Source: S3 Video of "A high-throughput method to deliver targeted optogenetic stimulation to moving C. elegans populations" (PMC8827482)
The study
The authors build a system that tracks many crawling C. elegans at once and projects light onto chosen body regions in real time, and use it to study behavioural responses to activation of the gentle touch neurons.

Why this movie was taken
It shows example trials with light aimed at the tail only. Day 2 adults (strain AML470) express the red-light-gated channel Chrimson in the six gentle touch neurons and crawl on agar under infrared dark-field illumination. The 20 numbered panels are 20 randomly selected stimulation events; the yellow square (panel 9) marks the paper's representative trial. Green line: tracked centerline; green dot: head; red circle: illumination (1 s, 80 uW/mm2, 0.5-mm spot centred on the tail tip). Each panel is re-centred on its worm, so a moving worm stays in view. Camera rate 30 frames per second; the red clock runs from -8.000 to 8.033, apparently seconds relative to stimulus onset. No scale bar is visible.

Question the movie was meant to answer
Does light aimed at the tail change how the worms move, and if so how and when?

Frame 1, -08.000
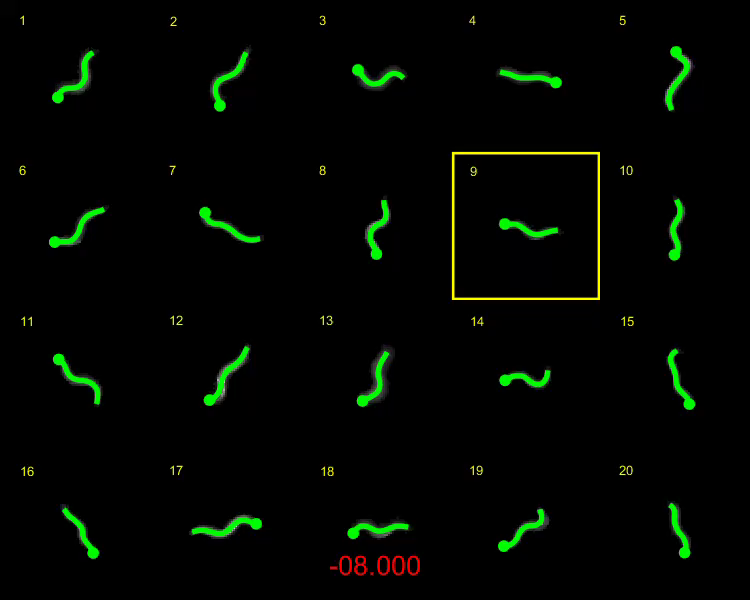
Each worm is a touch-response circuit driving a crawling body, and no light is falling on its Chrimson neurons yet. Crawling comes from dorsal and ventral body-wall muscles contracting in alternation, which bends the body into waves. From other work, waves passing head to tail push the worm forward, with the premotor interneurons AVB and PVC favouring this direction; AVA, AVD and AVE favour reversal.

The six gentle touch neurons feed this choice. ALML, ALMR and AVM sense the anterior body and normally trigger reversal; PLML and PLMR, with cell bodies in the tail, promote forward acceleration; PVM contributes little by itself. Touch normally opens MEC-4 channels, but Chrimson lets red light depolarise the neurons directly. A spot centred on the tail tip should reach mainly the PLM neurons, so the prediction is a forward speed-up rather than reversal.

Eight seconds before onset, no worm carries an illumination circle. Almost all hold smooth sinusoidal bends, deeper in worms 3 and 14 and shallow in worm 4, as expected of crawling animals; none is coiled or sharply folded in a turn. A single posture cannot give direction or speed, so the coming frames must supply each worm's own baseline.

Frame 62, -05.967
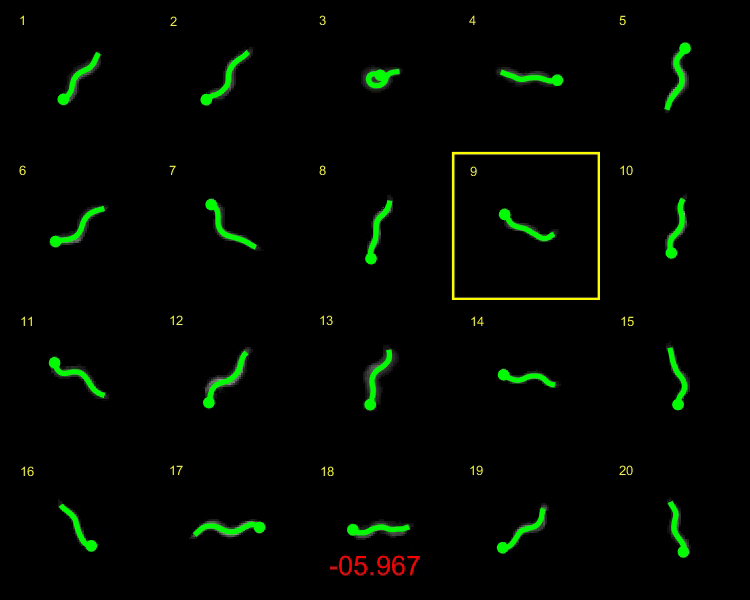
Most worms are crawling forward spontaneously, their motor circuits passing each bend from head to tail with no light on the touch neurons. In worm 17 a crest behind the head travels most of the way to the tail in about 2 s while a new one forms at the head. Bends also travel tailward in worms 12 and 13, and the tail hooks of worms 14 and 15 straighten as their bends run off the end. Forward drive through AVB and the B-type motor neurons probably sustains this rhythm.

Baselines differ: worms 4 and 6 barely change posture and are probably almost paused. In worm 19 the bends creep slightly toward the head, as in very slow backing rather than forward crawling.

Worm 3 is the other exception. Its front half curls until the head meets the body, by -6.633, and it remains coiled, as in a spontaneous deep turn. The tracked centerline jumps into this shape, so the exact onset is uncertain. With no illumination circle present, sharp turns evidently occur without stimulation, so one turn after onset would not by itself show a response to light.

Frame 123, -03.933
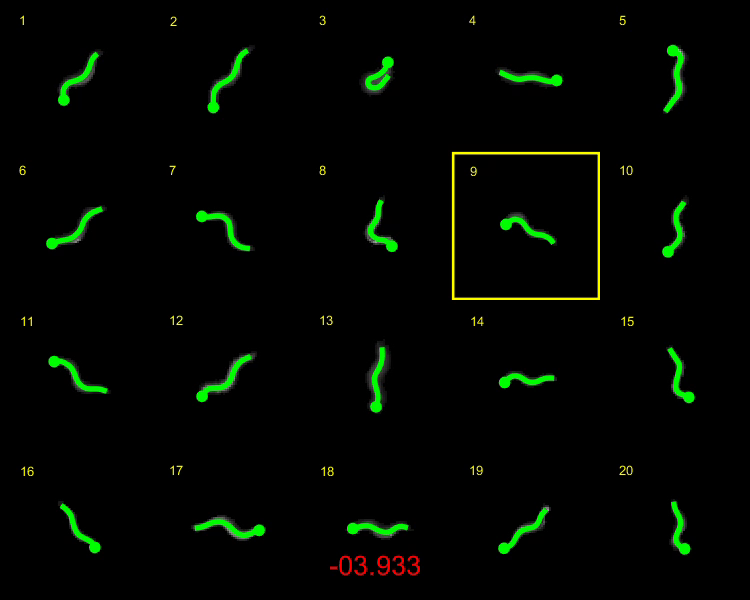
Spontaneous locomotion continues, still without light on the touch neurons, and worm 3 is coming out of its turn. Its head slides free of the coil by about -5.3, and from -4.9 the body is a hairpin, head and tail side by side and the fold near mid-body. The deep bend has therefore moved tailward from the front half, as in the omega turns known from other work, where strong one-sided, usually ventral, contraction redirects the worm. It has not fully straightened.

Worm 8 reorients differently: its head swings sideways from about -5.6, and the bend deepens behind it into an L shape without coiling. Head and neck muscles are probably steering an otherwise forward crawl.

Forward waves persist in most of the others. Worm 9 loses its tail hook and then forms a new bend behind the head, giving the representative trial an active forward baseline. Worms 4 and 6 change little, so they have more room to show a speed-up, and the bends of worm 19 still creep slightly toward the head.

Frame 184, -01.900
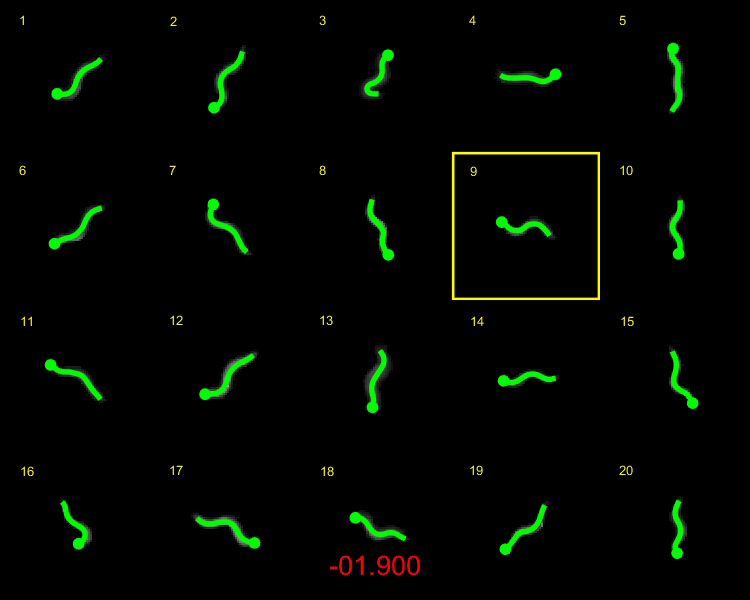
Worm 3 is completing its turn by crawling forward out of it. Its head extends away from the hairpin while the deep bend travels along the body, until by -1.9 only the tail is hooked. This supports the omega-like reading: the strong one-sided contraction is passed tailward like an ordinary forward wave. Worm 8's steering bend also shifts toward its tail and shallows, restoring a smooth S shape.

Forward rhythm persists in most of the others, still with no light on the touch neurons, but each circuit runs at its own pace. Worms 12 and 13 return close to their starting posture after about 2 s, a little under one full cycle. In worm 9 the crest behind the head only reaches the rear half while an opposite bend forms in front, so its baseline is forward but slower. Worm 6 still holds nearly the same shape, consistent with a pause. Pace also changes within a worm without light: worm 4 begins bending its head again from about -2.5, while worms 11 and 15 slow.

Worm 16 bends its head sharply to one side from about -2.5. Neck muscles are probably beginning a reorientation, so its posture at onset will need separate reading.

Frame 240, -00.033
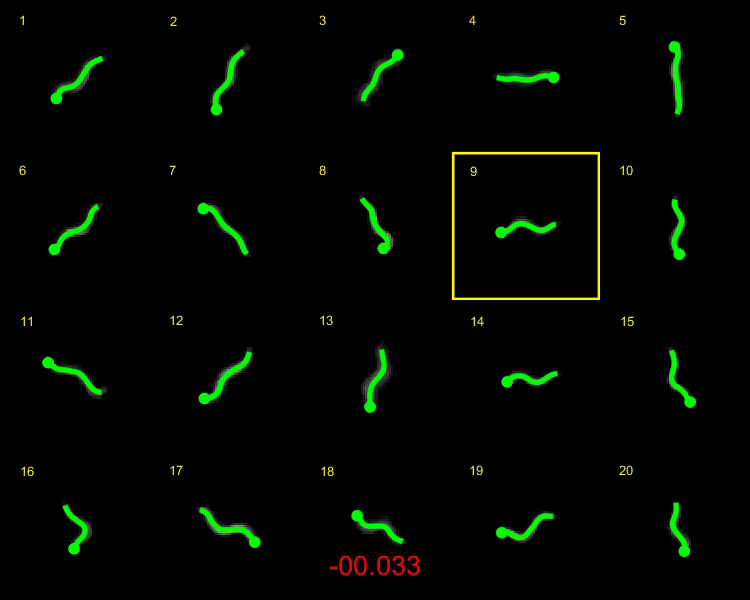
The last pre-stimulus interval ends with most worms still crawling forward and no illumination circle on any tail, so everything so far is spontaneous baseline. Worms 12 and 13 again complete roughly one cycle in 1.9 s. In worm 9, the bend behind the head travels into the rear half while an opposite one replaces it, about 0.6 of a cycle: forward, at roughly two-thirds of their rate. Worm 6 also shifts its bends tailward, so it is better described as crawling slowly than paused. Worm 11 has stalled, its bends fixed in place, and worm 15 nearly so. Worm 4's new head bend moves back toward mid-body and an opposite one starts at its head, so it has resumed slow forward waves unprompted.

Worm 3 has run its deep bend off the tail and regained a shallow S, finishing its turn before onset. Worm 16's sharp head bend has passed toward mid-body, leaving an L shape as the head extends in a new direction, probably a steering turn. Worm 8 hooks its head in the last half second. Worm 19 switches from near-stillness to brisk forward waves at about -2 and swings its head sideways, so any turning or pace change these worms show next cannot simply be credited to PLM activation.

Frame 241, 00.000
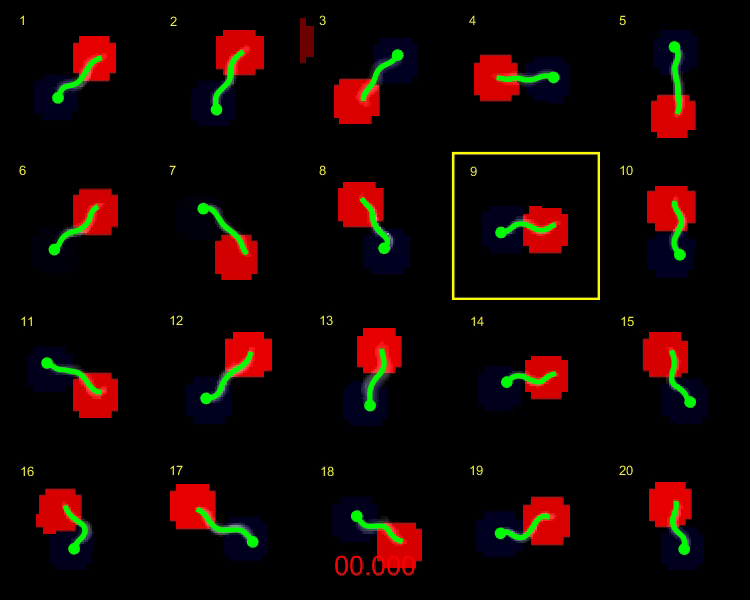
Red light reaches all 20 tails in this frame, so the Chrimson channels there should now be opening and letting cations depolarise the PLM neurons. Each spot covers the tail tip and typically close to the rear half of the body, from about a quarter in worm 5 to three-fifths in worm 14, where the PLM cell bodies and the back part of their processes lie. PVM is therefore probably lit in many worms, though it contributes little by itself. The heads, with most or all of the ALM and AVM cell bodies, lie outside the spots. A faint second patch around the heads looks the same as the marks on targets given zero light in the paper's unlit trials, so it most likely shows a tracked head target and not light on the anterior neurons.

No worm has visibly changed its movement, as expected 33 ms after the previous frame. Channel opening takes milliseconds, but the signal must still pass through the premotor interneurons to the muscles before a bend can change. Worms 8, 16 and 19 carry their pre-stimulus bends into the light, worm 11 enters it stalled, and worm 9 enters it in a steady forward crawl.

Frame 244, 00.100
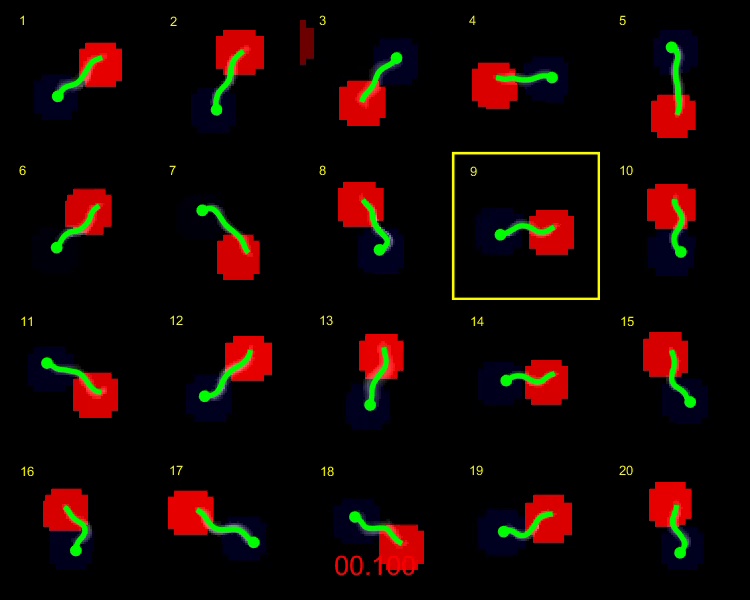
The PLM neurons are probably depolarised by now, but 0.1 s into the light no worm shows a clear change of gait. From other work, PLM excites the forward-promoting PVC interneurons through gap junctions and inhibits the reversal circuit, so the signal may already be spreading without yet altering muscle contraction. Even the fast crawlers, worms 12 and 13, would advance only about a twentieth of a cycle in this time, so a modest speed-up would not yet be detectable.

The clearest movement is in worm 8, whose head hooks further sideways, continuing the neck bend it began before onset. Worm 9 keeps its forward-crawling posture.

The spots shift slightly as the projector follows the tails, and all tail tips stay lit, so the drive onto PLM is continuous.

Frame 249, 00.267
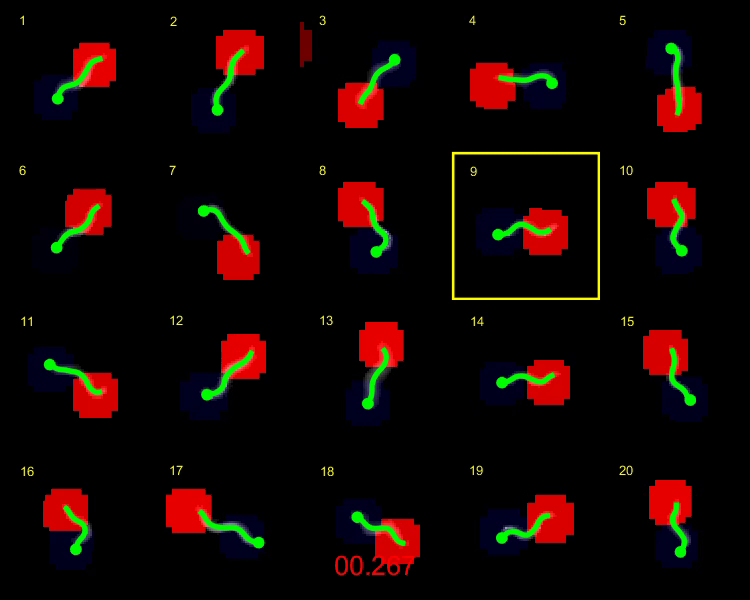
The forward command from PLM may now be reaching the motor circuit, but 0.27 s into the light no response common to all the worms is visible. The clearest changes are head bends. Worm 4 deepens a head bend to one side. That bend had already started about half a second before the light, as the next step of the slow waves it had resumed, so light need not have caused it. Worm 8's head hook tightens and worm 19's head swings further sideways, continuing turns they began before onset.

Worm 17's head extends slightly while worm 9 keeps its forward-crawling shape; both fit continued forward movement without proving acceleration. Worms 6, 7 and 16 barely change. No worm shows a clear run of headward waves that would indicate reversal. That fits selective tail stimulation, although it is still early: neck muscles can show a bend quickly, whereas a speed change needs a longer stretch of wave travel to measure.

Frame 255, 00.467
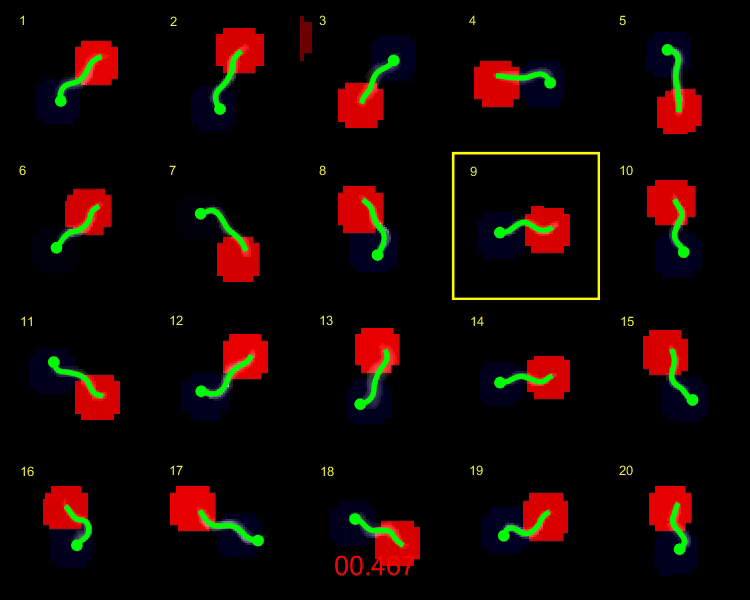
The forward command from PLM has probably reached the motor circuit by now, but through 0.47 s of light the worms still show mostly continued crawling and head steering, not a shared acceleration. In worm 8 the head hook opens and the head extends, so neck muscles are relaxing the bend that began before onset. Worms 12 and 13 swing their heads into a new bend, worm 13's the larger, about what their fast baseline rhythm would produce in 0.2 s. Worm 9's front crest shifts only slightly tailward, somewhat less than its pace just before the light would give.

Worms 1, 19 and 20 bend more behind the head, and worm 16 tightens its bend as the head draws in, continuing or renewing its earlier turn. These differ from worm to worm, as spontaneous steering would. Worm 4's head bend deepens and has shifted only slightly back, no faster than its waves before the light, so it does not support a stronger forward wave. Worm 6 barely changes, and no worm shows a clear reversal.

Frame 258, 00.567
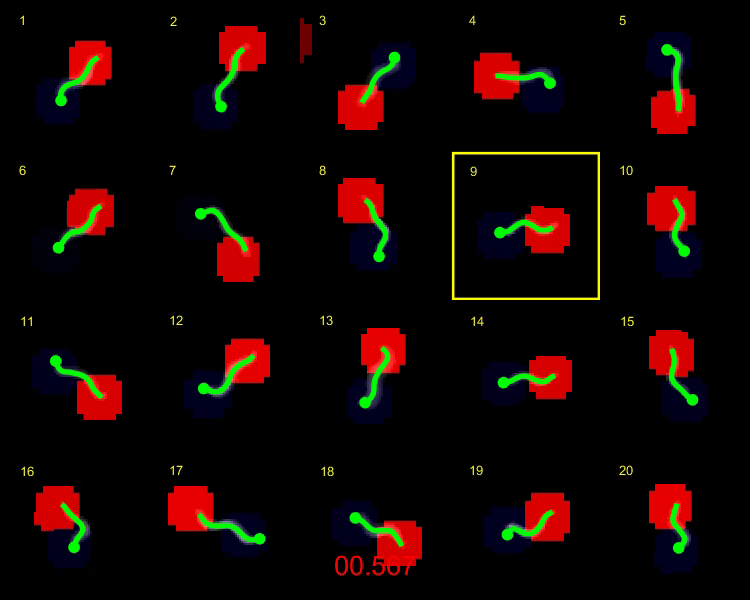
Through 0.57 s of light, the PLM neurons are probably still signalling for forward movement, but this 0.1 s brings no shared change of gait.

Worm 8 gives the clearest forward sign. Its head and neck straighten while the bend behind them sharpens and sits farther back, as if the neck contraction is being handed tailward by the B-type motor neurons. That fits forward crawling out of a turn begun before onset, and worm 8 also left an earlier turn this way without light, so PLM need not be the cause. Worm 16 likewise extends its head and partly opens its bend, so the tightening noted at 0.467 was brief and not the start of a coil.

Worm 13's head keeps swinging while its tail tip curls, consistent with its fast baseline wave running through the body. Worms 6, 7 and 9 scarcely change, so the representative trial shows no speed-up yet. No worm shows headward waves, which still argues against reversal.

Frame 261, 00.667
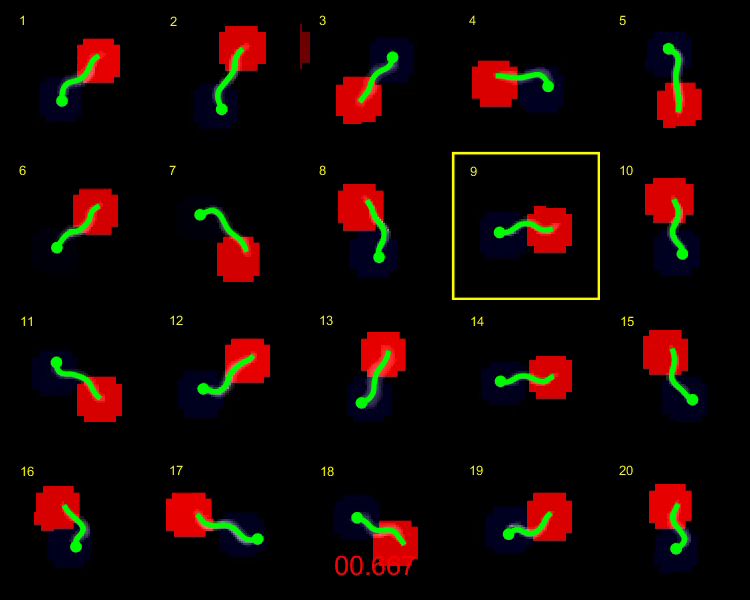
The PLM neurons have now been driven for two thirds of a second, but the motor circuits are mostly still producing each worm's own rhythm, with no burst of forward speed shared across the trials.

Worm 11 is a candidate individual response. It had been stalled for about two seconds before the light, and its mid-body bend has now begun to move tailward while its head bend deepens, so its forward waves have restarted during the pulse. A spontaneous restart is possible.

In worm 13 the tail hook straightens while its head swings farther to the side, as expected when one bend runs off the tail and another starts in front. Its baseline was already fast, so this is continued forward crawling rather than evidence of acceleration; the hook vanishes within one frame, so the tracker may exaggerate how abruptly it ends.

Worms 4 and 20 bend their heads a little further, probably through neck-muscle contraction. Worm 8's sharp bend becomes rounder as it continues out of its turn. Worms 7, 9 and 12 barely change, so the representative trial still shows no speed-up. With no headward waves, forward drive appears to be maintained.

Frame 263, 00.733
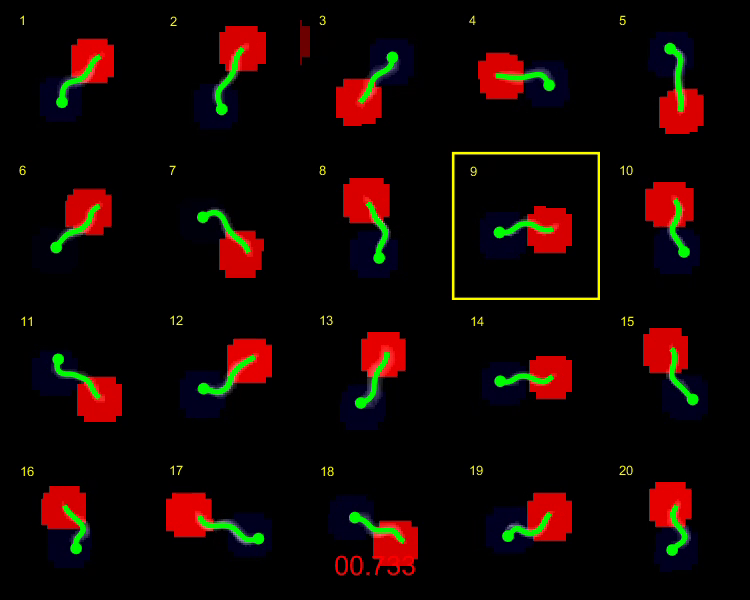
The PLM neurons remain under light, but in these 67 ms the motor circuits produce only small posture changes and no common speed-up. Worm 20 gives the clearest movement: its head keeps swinging in one direction, deepening the bend behind it, probably as neck muscles on one side continue to contract. Worm 11 likewise raises its head a little farther out of line with its body, consistent with its restarted forward waves. Otherwise the changes differ from worm to worm and fit ordinary head steering.

Worm 8's bend stays near mid-body, so its exit from the turn is not visibly faster. Worm 9 holds almost the same forward-crawling posture, as expected: such a short interval should carry only a few hundredths of a wave cycle at its pre-light rate. The missing change therefore does not rule out a modest PLM-driven acceleration. All tail tips remain lit, and no worm shows bends travelling toward the head, so there is still no sign of reversal.

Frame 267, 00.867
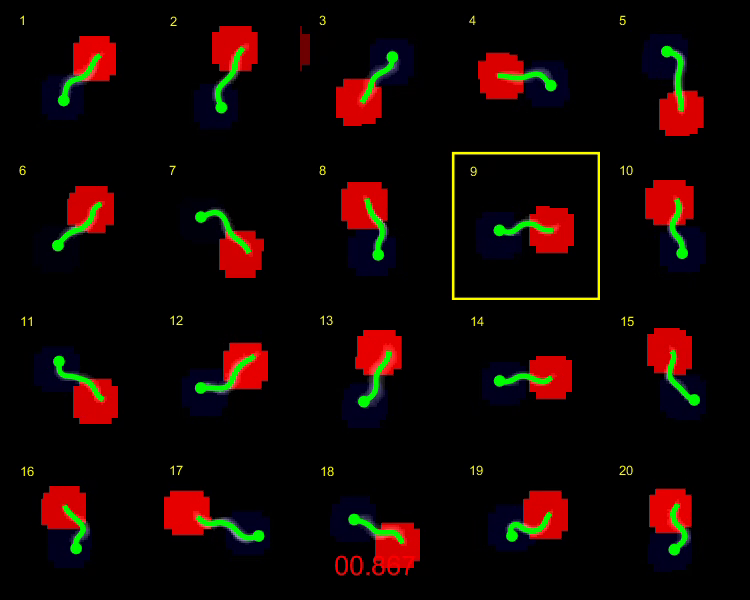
The PLM neurons are still being driven as the 1-s pulse nears its end, and individual worms now diverge in pace. Worm 5's head swings farther to one side and its front bend is passed back faster than any of its waves just before the light, a possible forward acceleration. Worm 13, among the fastest before the light, does the reverse: its mid-body bend has almost stopped advancing. PLM drive would not be expected to slow a forward crawl, so this is probably spontaneous, though touch-neuron activation of all six cells can also slow worms (PMC6054533).

In worm 9, the head tips slightly to the opposite side and a shallow new bend forms just behind it, which the B-type motor neurons would then pass tailward. Worms 10 and 17 make similar small bends, and in worm 12 the bend behind the head flattens and shifts slightly tailward, as its fast baseline predicts. Worm 19's head folds into a tighter hook as neck muscles continue the turn begun before onset. Worm 8's deep mid-body bend relaxes toward a smoother S, so its turn is resolving.

Forward movement is thus maintained without visible reversal, but no speed-up is shared by all the worms, and the representative trial shows none yet.

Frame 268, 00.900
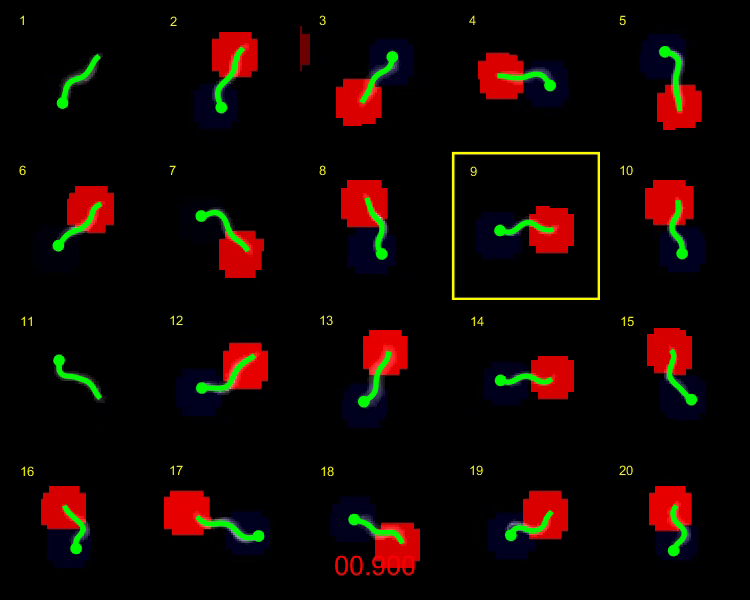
The light has gone from worms 1 and 11 while the other 18 tails stay lit, so the drive onto PLM no longer matches across trials. In those two worms Chrimson should close within tens of milliseconds, letting PLM repolarise, although activity already passed to the interneurons may outlast it. One frame cannot tell a slightly early end of the pulse from a brief dropout. Their faint head patches vanish with the tail spots, as expected if those patches only mark the paired head target, which received no light.

Neither worm changes its crawling posture as its light goes, as expected in 33 ms. Worm 8's head swings slightly to one side and worm 9 holds its shape. Worm 19's centerline appears to open its head hook, but the pale body still curves outside the line, so this is a tracking error, not muscle relaxation. No shared acceleration or reversal is visible.

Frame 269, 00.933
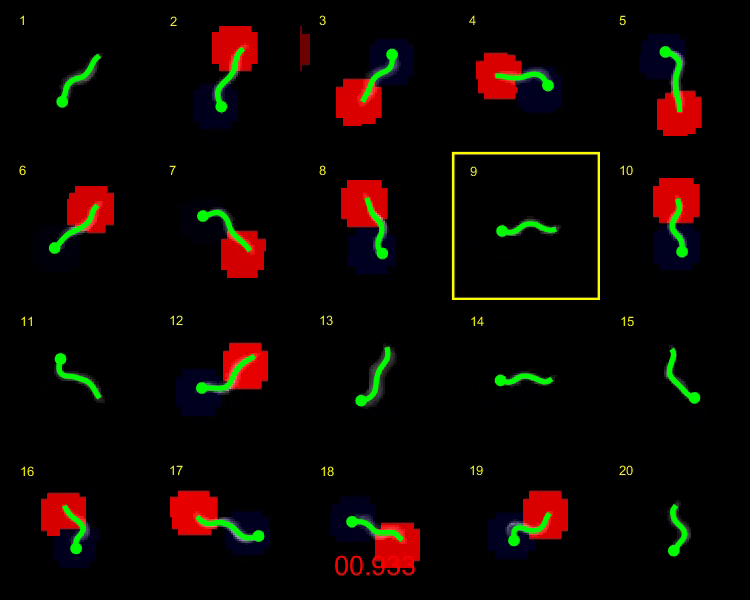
The PLM neurons are losing their drive in more of the worms: the light has now left worms 9, 13, 14, 15 and 20, while worms 1 and 11 stay dark and the other 13 tails remain lit. The continued darkness in worms 1 and 11 favours a slightly early end of the pulse over the brief dropout I considered. In the newly dark worms Chrimson should be closing and PLM repolarising, probably before the forward-promoting interneurons have lost their own excitation.

Crawling does not falter as the light goes. Worm 9 keeps its shallow forward-crawling wave, worm 13 moves its head slightly farther in the direction it was already swinging, and worms 14, 15 and 20 nearly hold their bends. In 33 ms this shows only that no motor change accompanies light-off. Worm 19's pale body still curves outside its centerline, so its head posture remains unreliable. No reversal or shared speed-up is visible; any after-effect must be sought over the coming seconds.

